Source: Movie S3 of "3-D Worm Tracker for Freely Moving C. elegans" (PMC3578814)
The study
The authors build a stereoscopic imaging system, with two synchronised cameras at right angles, to record the position and posture of single C. elegans moving in a 3-D environment instead of on a flat plate.

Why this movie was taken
It is part of the kinematic (posture) recordings. A young adult wild-type N2 hermaphrodite is filmed after burrowing into 2.5% gelatin in a cuvette. Imaging is by transmitted light, with no fluorescent marker: the worm is dark on a lighter background. The two halves of the frame are simultaneous views of the same worm from perpendicular directions (X-Z and Y-Z); the halves are unlabelled, so which is which is not certain. The vertical axis (Z) should be common to both. An operator moves the motorised stage to keep the worm at the focal point, so its place in the frame does not give its true displacement. Kinematic recordings were made at 13 frames/s with 16 ms exposure; the movie's playback speed is not stated, and there is no clock or scale bar.

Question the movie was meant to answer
What postures and kinds of movement does a worm show in a 3-D environment, and how do they appear from the two directions?

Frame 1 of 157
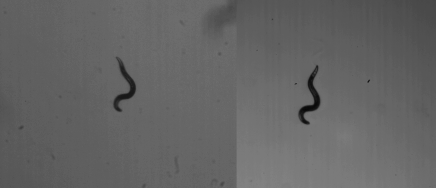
This adult hermaphrodite is a hydrostatic tube: an elastic cuticle under internal pressure, bent by 95 body-wall muscle cells arranged in four lengthwise quadrants. From other work, excitatory motor neurons contract muscle on one side while GABAergic neurons relax the other, and stretch feedback helps pass each bend along the body. On agar, where the worm lies on its side, this gives flat dorsoventral waves. Gelatin surrounds the body, giving lateral grip for thrust and freeing the worm to bend or roll out of one plane; the paired views test whether it does.

The worm now holds alternating bends, shallow in the upper body and tight in the lower, as expected of an undulating animal, though one frame cannot show motion. The posture already looks non-planar: the lower bends swing sideways about equally in both views, but the upper part is nearly straight in one and clearly curved in the other, whereas a flat wave would keep the same proportions throughout. The tapered upper end is clear for about a seventh of the body's length and, in the sharper view, holds two brighter spots, as a pharynx with its bulbs would ahead of the dark intestine. It is therefore probably the head. The lower end, probably the tail, is darker and looks blunt, perhaps because it is partly foreshortened.

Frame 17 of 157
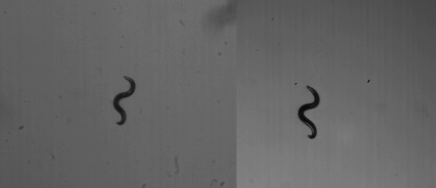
The worm is crawling backward, tail first, driven by bends that start at the tail and pass toward the head. Its two main bends stay almost fixed in the gelatin, shifting by only about 2% of body length while roughly a quarter of the body slides through them. The clear head follows along the same track. The gelatin therefore holds the flanks and muscle shortening becomes thrust. In other work, AVA interneurons and the A-type motor neurons they act on drive such backward crawling (PMC5780044).

The leading tail first straightens its hook, then curls the opposite way, starting the next bend. This probably reflects activity switching from one side's muscles to the other's near the tail.

The non-planar stretch noted earlier has largely passed off the trailing head. The new tail curl swings the same way in both views, as a nearly flat wave oblique to both cameras would.

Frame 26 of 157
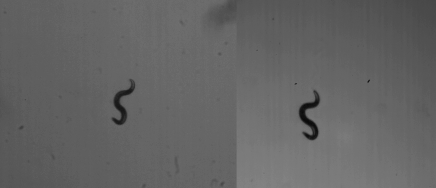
The worm keeps threading backward through its own bends, and the tail extends the curl it had begun into a full bend. The tail tip advances and the head is drawn in by about the same amount, roughly an eighth of a body length, while the older bends hardly shift in the gelatin. That matching again suggests little slip: the gelatin walls take the sideways push and the body slides along its curved channel.

The muscles near the tail have not yet switched sides. The tip keeps bending the same way until it points partly back upward, so the reversal is using high-amplitude undulation. Probably the same side's muscle stays active, with each newly arriving segment taking up the bend.

The trailing end stays clear, with pale streaks inside it as expected of a pharynx, which supports a head pulled along behind a backward-moving body. The alternating bends look much alike in both views, consistent with a nearly flat wave oblique to both cameras; no clear roll is visible here.

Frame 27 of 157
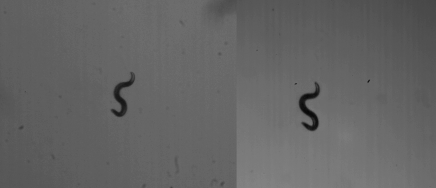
The worm continues its backward crawl and makes no new manoeuvre. Relative to its own bends, the tail tip extends at most slightly further, still curling the same way, while the head draws in by a similarly small amount. The muscles near the tail therefore still show no switch of sides.

The whole worm also jumps upward by about a sixth of its vertical span, with its posture almost unchanged. A crawling worm cannot translate rigidly like this without passing a wave along its body. The jump appears along the shared vertical axis in both views, so it is almost certainly the operator recentring the stage.

The sharp specks do not move with the worm, so they probably sit on the optics and not in the gel. The body still follows its own curved path, which fits good grip in gelatin, but slip can't be measured in this step. The bends still correspond in both views, with no visible roll.

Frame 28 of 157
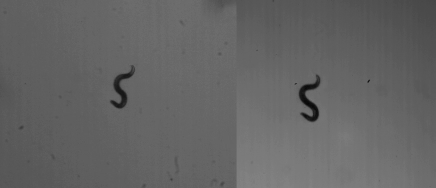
The worm continues the same backward crawl, and its posture barely changes. Measured against its own bends, the head draws in by only about two percent of body length, while the tail reaches slightly further along its upturned path. The body therefore still slides through its existing curves, probably driven by the ongoing wave of alternating muscle activity passing from tail toward head. The leading tail has not begun an opposite bend, so no switch of muscle side can be seen.

The whole worm again jumps upward by about a sixth of its vertical span, equally in both views, which is almost certainly another stage correction. A faint speck near the top of one view seems to rise by about the same amount while the sharp specks stay put. If that faint speck sits in the gelatin, worm and gel moved together, supporting stage motion over sudden swimming. The bends keep matching between views, with no sign of a roll.

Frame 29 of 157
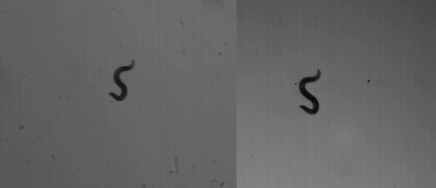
The worm keeps crawling backward, and its tail tip may be starting the next bend. Allowing for another rigid upward shift, the head draws in toward its nearest bend by about two percent of body length, and the tail reaches slightly further outward. The body between them still holds the same two curves, so it continues to slide along its own path.

In both views the very tip of the tail now lies flatter, pointing more sideways than along the rising line of the body next to it. This could be the first sign of the muscle on the opposite side taking over, which would make the curl an ordinary large undulation of the reversal. The change is small, though, and could be a brief local movement of the tail tip.

The dark smear at the upper edge of one view moves up with the worm, supporting stage motion again. The two views still match, with no visible roll.

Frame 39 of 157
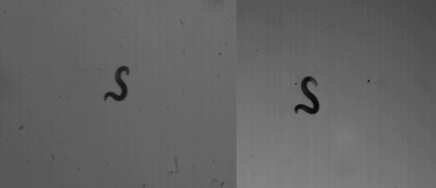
The worm's backward run carries on for about another tenth of a body length, then slows almost to a stop in the last few frames while the head folds into a hook. First the tail switches sides: its tip flattens, then hooks downward, opposite to its earlier curl, starting the next backward-travelling half-wave. This supports the hint in the last note that the long curl was one phase of a large undulation.

At the other end, the head's old outward bend runs off its tip as the worm draws it in, and the clear head then folds tightly inward, away from its earlier course. The two middle bends barely move, so the mid-body still threads along its path, but the head leaves that path and sweeps sideways. Muscle on the hook's inner side is probably contracting strongly. In other work, an omega turn begins with a steep head bend to the ventral side as a reversal gives way to forward crawling (PMC3614513), so this could be the start of a turn. It could also be the arriving bend of the reversal itself, ending in a pause.

Both new hooks appear in both views, as a nearly flat oblique wave would, with no clear roll.

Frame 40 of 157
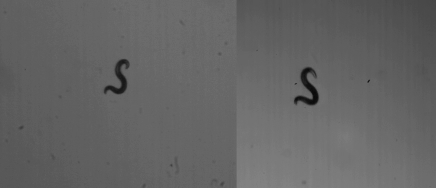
The worm's backward run has stopped. The head stays hooked, and its clear tip reaches slightly further around the hook. The two middle bends keep their shape but lie about one to two percent of body length nearer the tail along the body, the opposite of the earlier drift toward the head. One step this small cannot separate a pause from the first forward movement. The tail's own new hook is unchanged.

The worm's upward jump is again carriage by the stage. Faint specks in each view move by nearly the same amount as the worm in that view, while the sharp specks stay put, so the faint ones are probably in the gelatin. Against this better reference the mid-body shifts very little, consistent with the gel holding its flanks. Neither view shows a clear roll.

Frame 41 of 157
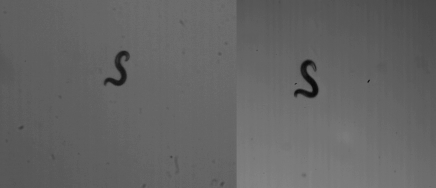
The worm is probably beginning to crawl forward, after only a very brief pause. Apart from another stage carriage upward, shared by worm and faint gel specks in both views, the clear head again reaches slightly further around its hook. The bends have now shifted three to four percent of body length toward the tail since the backward run stopped, in both views. Local bending of the head tip alone would not move the mid-body bends along the body.

If so, the wave has changed direction: it ran from tail to head during the reversal and now runs from head to tail. The head's curl stays tight, so muscle on its inner side is probably still shortened. Pale lengthwise streaks in this end fit the pharynx. The views still match, with no clear roll.

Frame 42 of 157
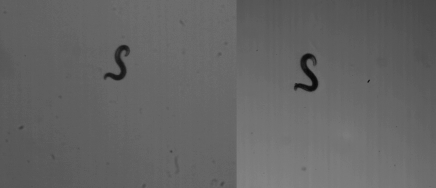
The worm has now switched from backward to forward crawling. The clear head reaches further around its hook, the tail draws in very slightly in both views, and the bends have shifted about five percent of body length toward the tail since the backward run stopped. The two middle bends hold their shape and rise with a faint gel speck in each view, so the gelatin probably anchors them while the stage moves.

The change came within a few frames, with no long rest between the two directions. In other work, the circuits for backward and forward crawling inhibit each other, which stabilises each state and helps the transition between them (PMC5780044). These frames show only the outcome. Forward crawling is starting with the head already bent hard to one side, as an omega turn does in other work.

The new lump at the hooked tail is only a stationary optical speck overlapping it, so it is not a new bend or roll.

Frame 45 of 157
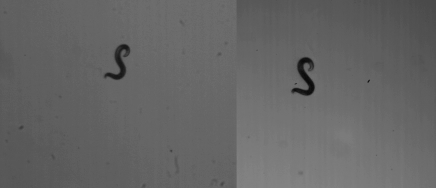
The worm is now crawling forward, sliding head first around its own hook. The clear head curls further by a few percent of body length, while the dark tail draws in and its small hook shortens. Both changes appear in both views. Between the ends, the two large bends keep their shape, so the body threads through its own curves. Probably each segment's muscles are taking up the bend of the segment now ahead of it, so the wave passes toward the tail.

The pale lengthwise streaks in the leading end fit the pharynx. The head keeps curling the same way instead of swinging back, which makes this look more like the opening of a sharp turn than an ordinary undulation. In other work, B-type motor neurons drive forward crawling and A-type motor neurons backward crawling (PMC5780044), so the drive has probably passed from one class to the other.

One view's downward shift is shared by a faint gel speck but absent from the other view, so it isn't swimming.

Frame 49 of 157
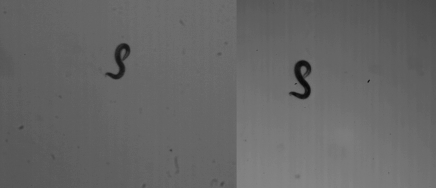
The worm keeps crawling head first, closing its head into a tight loop against its own mid-body. The clear tip advances steadily around its curve by a few percent of body length, while the dark tail draws in slightly in both views. The two main bends largely hold their shape, so the body still threads through its own path.

The head meets or overlaps the mid-body at matching heights in both perpendicular views. It therefore probably lies close to the body in three dimensions, and may touch it. Such a deep curl suggests that muscle on the inner side remains strongly active, without a switch to the other side yet. This is how an omega turn looks in other work, where most wild-type heads touch the ventral side of the body after a touch-evoked reversal (PMC3614513). Which side is ventral cannot be seen here, and nothing shows what triggered the turn.

One view's sideways and downward shift is shared by faint gel specks, so it isn't locomotion. No roll is evident.

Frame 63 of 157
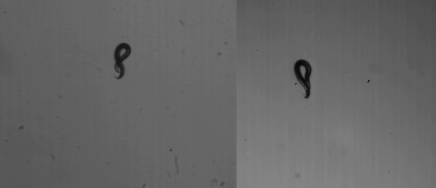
The worm keeps crawling head first, and the deep loop has become a sharp, omega-like turn: the clear head passes the mid-body and runs back along its own lower body, while the dark tail is drawn in until only a short hook remains. The upper bend stays nearly in place as the body threads around it, so inner-side muscle is probably staying shortened in each segment that arrives there.

In one view the head crosses to the far side of the mid-body. In the other it first emerges beside the body, then runs closely along it. The two stretches of body therefore probably pass at different depths, making the loop non-planar.

The dark tail now tapers to a faint, fine point, as expected of a hermaphrodite, though the faintest line could be its track in the gelatin. In other work an omega turn often follows a long reversal, and the head slides along the body as the bend passes backward (PMC3614513), so this turn would reorient the worm after its backward run.

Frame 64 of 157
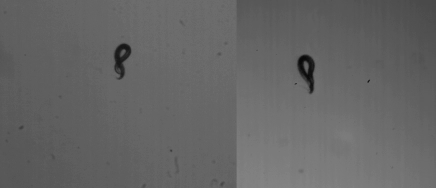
The worm holds its omega-like turn and probably slides a little further around it, head first. The upper bend keeps nearly the same size and curvature in both views, so inner-side muscle there is probably still shortened. Below it, in one view, the pale gap between the head and the lower body narrows, so the two stretches overlap more. The tail's hook also looks slightly smaller, which would fit the tail being drawn in, but these changes are close to the limit of one step.

The larger upward and sideways shift in that view is shared by faint gel specks, so the gelatin carries the worm along. The other view shows almost no vertical shift, although that axis should be common, so the first view has moved against the second and heights can't be compared between them across this step. That mismatch need not mean a roll. The fine line beside the tail persists, and could still be tail tip or gel track.

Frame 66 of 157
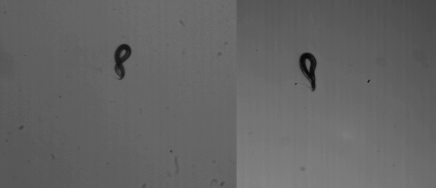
The worm keeps threading slowly around its omega-like turn, with the tapered tail following. In one view, the tail's hook shortens while the surrounding gel specks stay almost still, so the change belongs to the worm. The other view also shows less hook projecting beside the lower body. The clear head still lies along the lower body, though its advance is harder to measure because the two overlap.

The upper bend keeps its size and curvature. Muscle on its inner side is therefore probably still shortened, with each arriving segment taking over the same bend, and the gelatin supporting its flanks.

The second view's upward and sideways shift is again shared by its faint gel specks and missing from the first view, so it isn't locomotion. The pale lengthwise streaks there look clearer, but a focus change could explain that, so they don't show a roll. The fine line stretches further from the shortened hook, which fits either a whip-like tail tip or a track left in the gel.

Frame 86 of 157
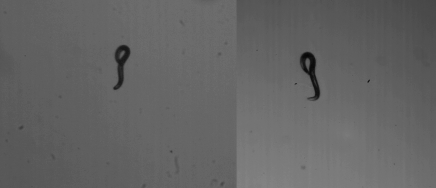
The worm completes its omega-like turn and drives out along a new heading, clear end first. That end slides down past the lower body and emerges well beyond it, while the dark hook is drawn up until the trailing tip reaches the crossing and is lost against the body. The upper loop stays nearly in place and only tightens a little, so each segment probably takes up the same bend as it passes through, then relaxes.

The emerging end shows pale lengthwise streaks like a pharynx and swings actively, first to one side, then into a hook the opposite way. This strengthens the head assignment and suggests the head muscles have switched sides, starting a new undulation as the turn ends. The hook is sharp in one view and shallow in the other, although the loop is open in both, so head and loop probably bend in different planes.

The fine line lingers, fading, after the tail has withdrawn, so it was probably a track in the gelatin, not a whip-like tail tip.

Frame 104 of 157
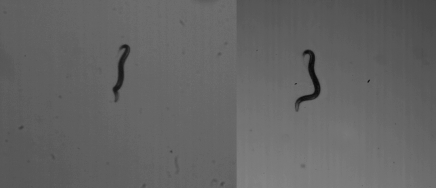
The worm finishes its omega-like turn and crawls away head first, with the tail unwinding from the loop. The head advances by roughly a fifth of a body length as the tail draws back around the upper bend, opening the loop into a shrinking hook. The tail's long, fine taper, opposite the clear, streaked head, firmly supports the revised head assignment.

Faint gel specks now hardly move, so the stage is almost still and slip can be judged: both bends stay nearly fixed while the body threads through them, showing good grip in the gelatin.

The head first extends its hook sideways, then bends downward, so opposing muscle has probably taken over and begun the next half-wave. In the other view the head stays a blunt, dark end until that switch, then emerges as a clear tip, so the sideways stretch pointed mostly along that camera's axis. The loop was open in both views, so the worm's bending plane differs along its body, probably through a roll or out-of-plane head bending.

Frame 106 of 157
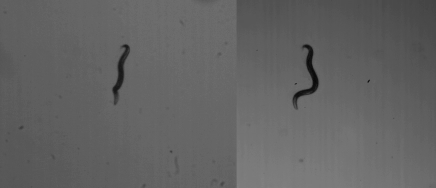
The worm keeps crawling head first, and the new half-wave begun at the head is deepening. Measured against the upper bend, the head tip advances in both views by a few percent of body length, while the slender tail is drawn further around that bend and its hook shortens. The bends between them hold their shape, so the body is still threading along its own path, with each segment probably taking up the curve of the segment ahead.

In one view the streaked head first points straight down, then curves back toward the side the mid-body bulges to. Muscle on the newly active side is therefore probably still shortening and drawing in segments behind the snout. The other view shows the head lengthening but nearly straight, so this new bend lies mostly in one camera's plane; no fresh roll is evident.

The first view's upward shift is shared by its faint gel specks but absent from the other, so it isn't locomotion.

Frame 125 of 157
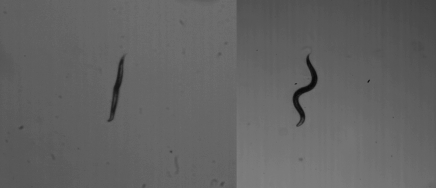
The worm now crawls steadily forward along its new heading, and its undulation has become nearly planar. Seen face-on in one view, the streaked head swings out to finish the half-wave noted earlier, straightens, then hooks back the opposite way. Its muscles have therefore probably switched sides again, while the previous bend now occupies segments behind the head.

The head advances by about a fifth of a body length as the tail's hook unwinds and straightens. Faint gel specks hardly move, and the main bends stay almost in place, so each segment follows through the same curves with little slip. The fine arc stays where the tail was hooked as the tail leaves it, supporting a track in the gelatin.

The other view becomes almost straight, as expected for a flat wave seen edge-on. Its earlier kinks disappear as the turn's posture leaves the body, perhaps with a slight roll; only the head tip still tilts out of this plane.

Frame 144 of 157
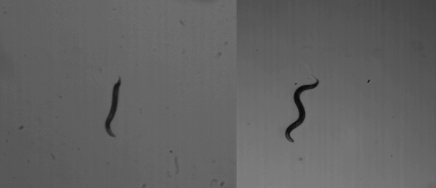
The worm keeps crawling head first with little slip, but its newest bend lies in a different plane from those behind it. The head extends its sideways hook, then turns downward and curls back the other way, so opposing muscle has probably taken over again. Meanwhile the body slides around the rearmost bend by about 30% of its length. Gel specks stay still and the older bends ease back by only a few percent of body length, so the body largely follows its own path.

In the view that was nearly straight, the head now makes a clear curve while the mid-body remains much straighter. The head tilt in the last note passed back only as a shallow bend in this view. The half-wave after it, of opposite sense, keeps about two-thirds of the curvature seen in the other view, so the nearly flat posture was brief. The anterior body may have rolled, or the head may have bent out of plane; in other work, head neurons such as SMB innervate separate muscle quadrants there (PMC4549117).

Faint lines remain where the tail has just been, further supporting tracks in the gelatin.

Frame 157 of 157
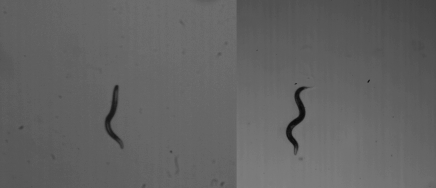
The worm keeps crawling head first, and the out-of-plane bend is now passing into the body behind the head. The head advances by roughly 15% of a body length as the tail draws in around the rearmost bend. Gel specks and older bends hardly move, so grip remains good, and the fine arc left by the tail fits a gelatin track.

The head straightens its last curl, briefly points more sideways, then turns downward quickly in both views. Opposing muscles have probably taken over, starting another half-wave while the body behind slides on steadily.

In the straighter view, the bend that began near the snout stays in place while segments farther back enter it. A passing head movement alone is therefore less likely: the body is following a three-dimensional path, perhaps by rolling or by uneven activity across its four muscle quadrants, which these silhouettes cannot separate. The rear still bends mainly in the other view, so the worm ends the movie bent in more than one plane.

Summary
The worm moves by passing alternating body-wall muscle bends along a pressurised, elastic body. Gelatin supports its flanks and turns those bends into thrust: while the stage is still, the bends drift by only about a tenth of the distance the body slides through them. The clear end, with pale streaks and brighter spots like a pharynx, is the head from the first frame, and the opposite end proves to have the long tail taper. The worm first backs up, tail first, with bends running from tail to head (frames 1–36), and stalls at about 36–39 as the head folds into a hook. It reverses direction within a few frames and crawls forward from about frame 40. It then curls its head against the mid-body (49), runs it back along the body in an omega-like turn (63–66), and drives out of the loop (86–104). From 104 to 157 it crawls forward, with new half-waves starting at the head. The turn brings its head round to face the way it had been backing. Rigid jumps at frames 27–29 and 40–42 were stage corrections. Only 121 of the 157 frames are distinct. If those were recorded in succession at 13 frames/s, the movie spans about 9 s, and the worm backs at roughly 0.28 and advances at roughly 0.25 body lengths per second.

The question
The movie answers this partly. One worm shows a reversal, a brief stall, forward undulation and an omega-like turn. A nearly flat wave oblique to both cameras looks alike in both views (frames 29 and 45), whereas one seen edge-on looks almost straight in one view and wavy in the other (125). Non-planar postures have proportions that differ between views along the body: frame 1, the turn and its exit (63–104), and the final run (144–157). Crossing order in frame 63 also suggests depth separation. Silhouettes cannot separate rolling from out-of-plane bending. One view also shifts vertically on its own, gel and worm together, around frames 45–51, 63–66 and 104–107, so heights must be realigned before exact reconstruction. One worm cannot show the full repertoire.

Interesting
First, a reversal led into an omega-like turn inside gel (frames 1–104), and the steep head bend formed as backing stopped. That matches the sequence described on agar, where a steep ventral head bend starts the turn as forward crawling resumes (PMC3614513), suggesting that reorientation works the same way in 3-D. I am confident of the sequence, but not of its trigger or of which side is ventral. Imaging AVA calcium, or silencing AVA, RIV or SMD neurons, would test shared circuitry.

Second, an out-of-plane bend began at the head after frame 130, and segments behind then entered it (to 157). The head may steer the body's plane, through rolling or uneven activity of muscle quadrants. I am fairly sure of the non-planarity, unsure of its cause. Tracking the vulva as a roll marker, with calcium imaging of the four quadrants, could separate these.

Third, fine lines stayed where the tail had been (63–157), and faint crooked ones already lay beyond the head at the start. They are probably tracks in yielded gelatin; another recording from the same study shows a wavy line trailing behind a worm's tail. Embedded beads would show gel deformation and slip, and varying gelatin stiffness and watching whether worms reuse tracks would test whether they ease later crawling.

